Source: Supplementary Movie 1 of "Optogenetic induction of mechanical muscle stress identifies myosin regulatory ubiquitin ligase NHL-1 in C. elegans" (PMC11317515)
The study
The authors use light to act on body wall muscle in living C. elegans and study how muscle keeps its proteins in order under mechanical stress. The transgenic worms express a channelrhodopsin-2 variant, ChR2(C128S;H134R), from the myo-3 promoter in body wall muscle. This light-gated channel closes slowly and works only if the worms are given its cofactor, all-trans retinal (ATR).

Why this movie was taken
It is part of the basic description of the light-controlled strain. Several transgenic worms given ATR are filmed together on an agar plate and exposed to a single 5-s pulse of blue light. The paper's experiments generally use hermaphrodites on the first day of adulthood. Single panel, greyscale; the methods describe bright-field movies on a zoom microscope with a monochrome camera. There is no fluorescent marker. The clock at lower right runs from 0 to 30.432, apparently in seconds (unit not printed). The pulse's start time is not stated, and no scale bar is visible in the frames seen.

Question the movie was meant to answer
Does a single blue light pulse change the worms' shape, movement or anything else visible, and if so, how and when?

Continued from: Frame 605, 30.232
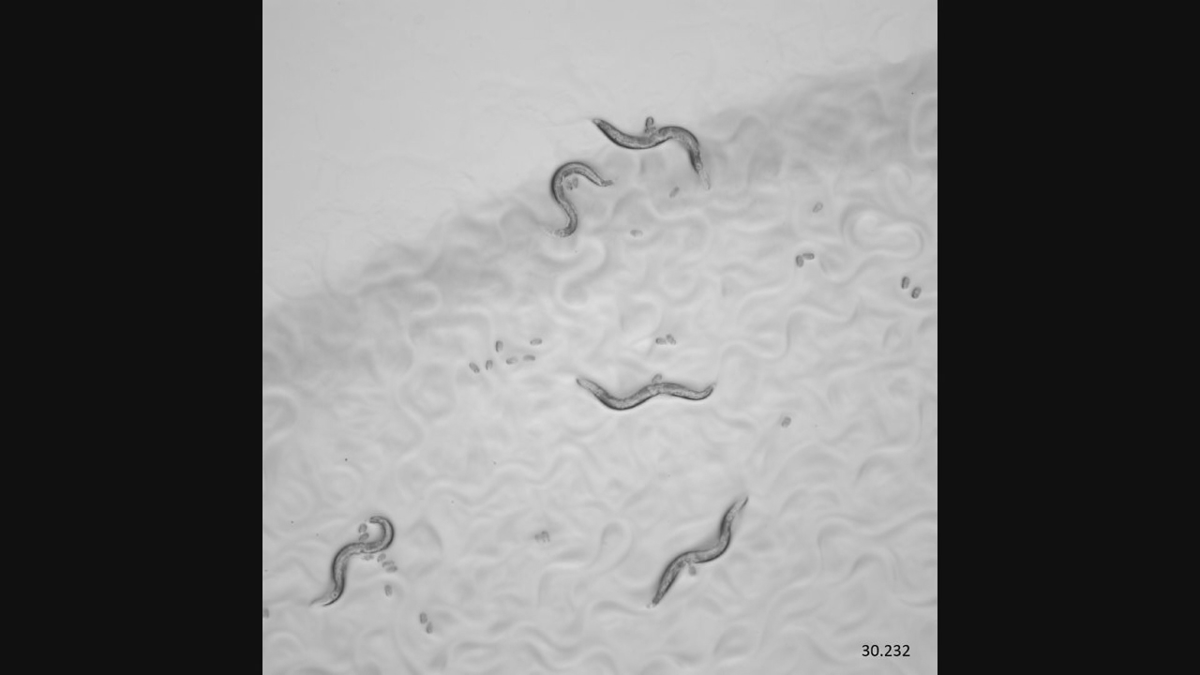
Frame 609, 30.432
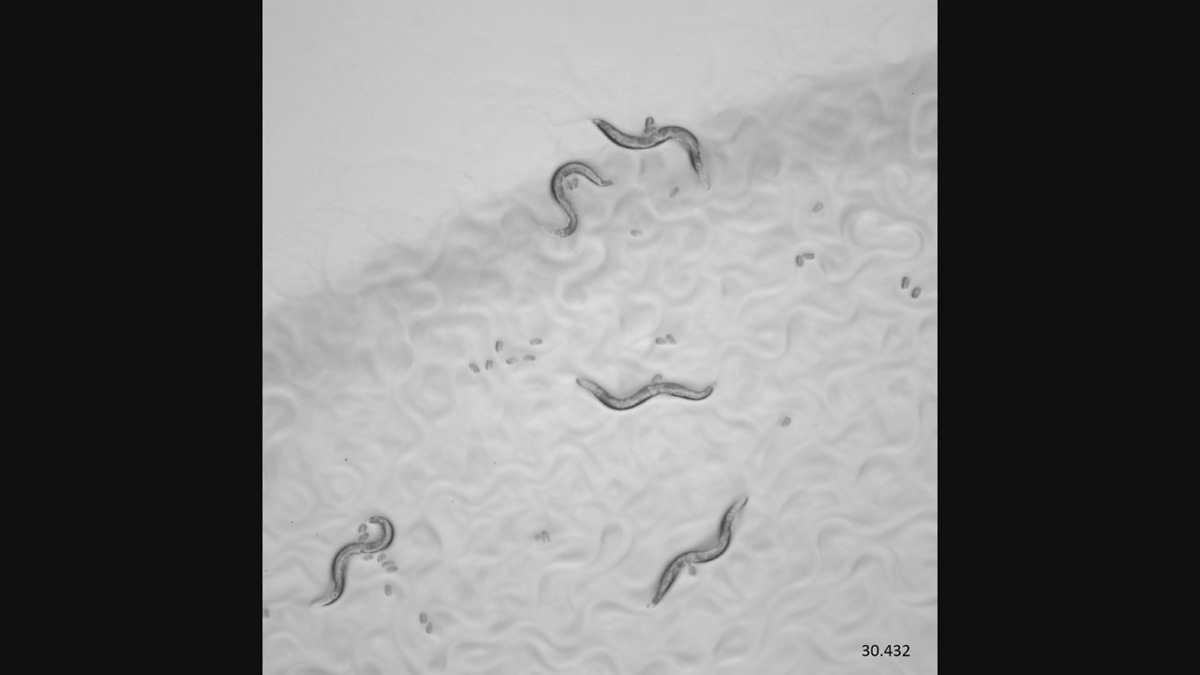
The body wall muscle stays contracted through the last 0.2 s of the movie: all five worms keep their shortened length, bends and tip positions, and the eggs stay beside the vulvas. So short an interval adds almost nothing to the long hold already seen, and it would be too brief to reveal a slow decline in force. It does confirm that no worm starts to lengthen or probe before recording stops, about 19.2 s after the light went off.

Enough ChR2 channels probably remain open to keep the muscle depolarised, but the movie ends before this state breaks, so its full duration and its reversibility stay unknown. A longer recording that caught renewed bending would separate lasting channel current from a muscle that cannot relax, and worms raised without ATR would show whether working ChR2 is needed.

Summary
Motor neurons normally make dorsal and ventral body wall muscle alternate, so bends travel along the worm. From 0 to 5.9 s this control was intact: the worms probed, crept along their own curves or dwelt, without shared shortening. The field brightened near 6.0 s and dimmed near 11.1 s, marking the pulse. Blue light should open ChR2, depolarise the muscle and raise calcium on both sides at once.

From 6.2 to 6.6 s the worms shortened and locomotion stopped. Comparing 5.906 with 11.211, in matching light, all five are about a fifth shorter along the midline and 6 to 11% thicker at mid-body. Worms with this variant shortened by about 15% on average in other work (PMC5794093). Eggs emerged at about 7.1 s beside the egg cluster, 7.4 s in the uppermost worm, 7.9 s in the lower worm and 8.9 s in the central worm. The coiled worm laid at 13.6 and 14.5 s, in darkness.

Contraction then held without visible change to 30.432, about 19 s after the light. Slowly closing channels probably maintain it, but neither current nor calcium was measured.

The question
Partly, though the visible response itself is clear. After the pulse starts, the worms shorten and thicken, stop crawling and probing, and lay eggs, while keeping their main bends. Comparing 5.906 with 11.211 shows the shortening and four of the layings; 15.015 adds the coiled worm's eggs, and 30.432 shows that the contraction persists. Shortening begins about 0.2 s after onset and outlasts the light by at least 19 s. Pulse timing is inferred from brightness. Pale head tips make each length uncertain by a few percent. Without ATR-free or unilluminated animals, the movie cannot prove that ChR2 is required, and no recovery is seen.

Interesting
1. Egg release is staggered, with first eggs from about 1.1 to 7.6 s after onset, although contraction starts quickly. Expulsion may need a pressure or vulval-opening threshold that depends on uterine contents. The delays are clear; the cause is uncertain. ChR2 restricted to either body wall or vulval muscle, with uterine egg counts, would separate the routes.

2. Main bends survive contraction for over 24 s, although the lower worm's hooked head swings open into line with its body within about 2.4 s. Both sides may stiffen together around the existing posture, or agar grooves and surface tension may hold it, with less grip on the narrow head. The persistence is clear; the mechanism is a guess. Repeating the pulse in liquid while measuring curvature would test this.

3. Shortening looks uneven: in the central and coiled worms one thin, pale end draws in while the other barely moves. Muscle force, cuticle stiffness or grip on the agar may differ along the body. I am moderately sure of the pattern, in two animals. Tracking cuticle landmarks would map local strain, and muscle calcium imaging would test for uneven activation.

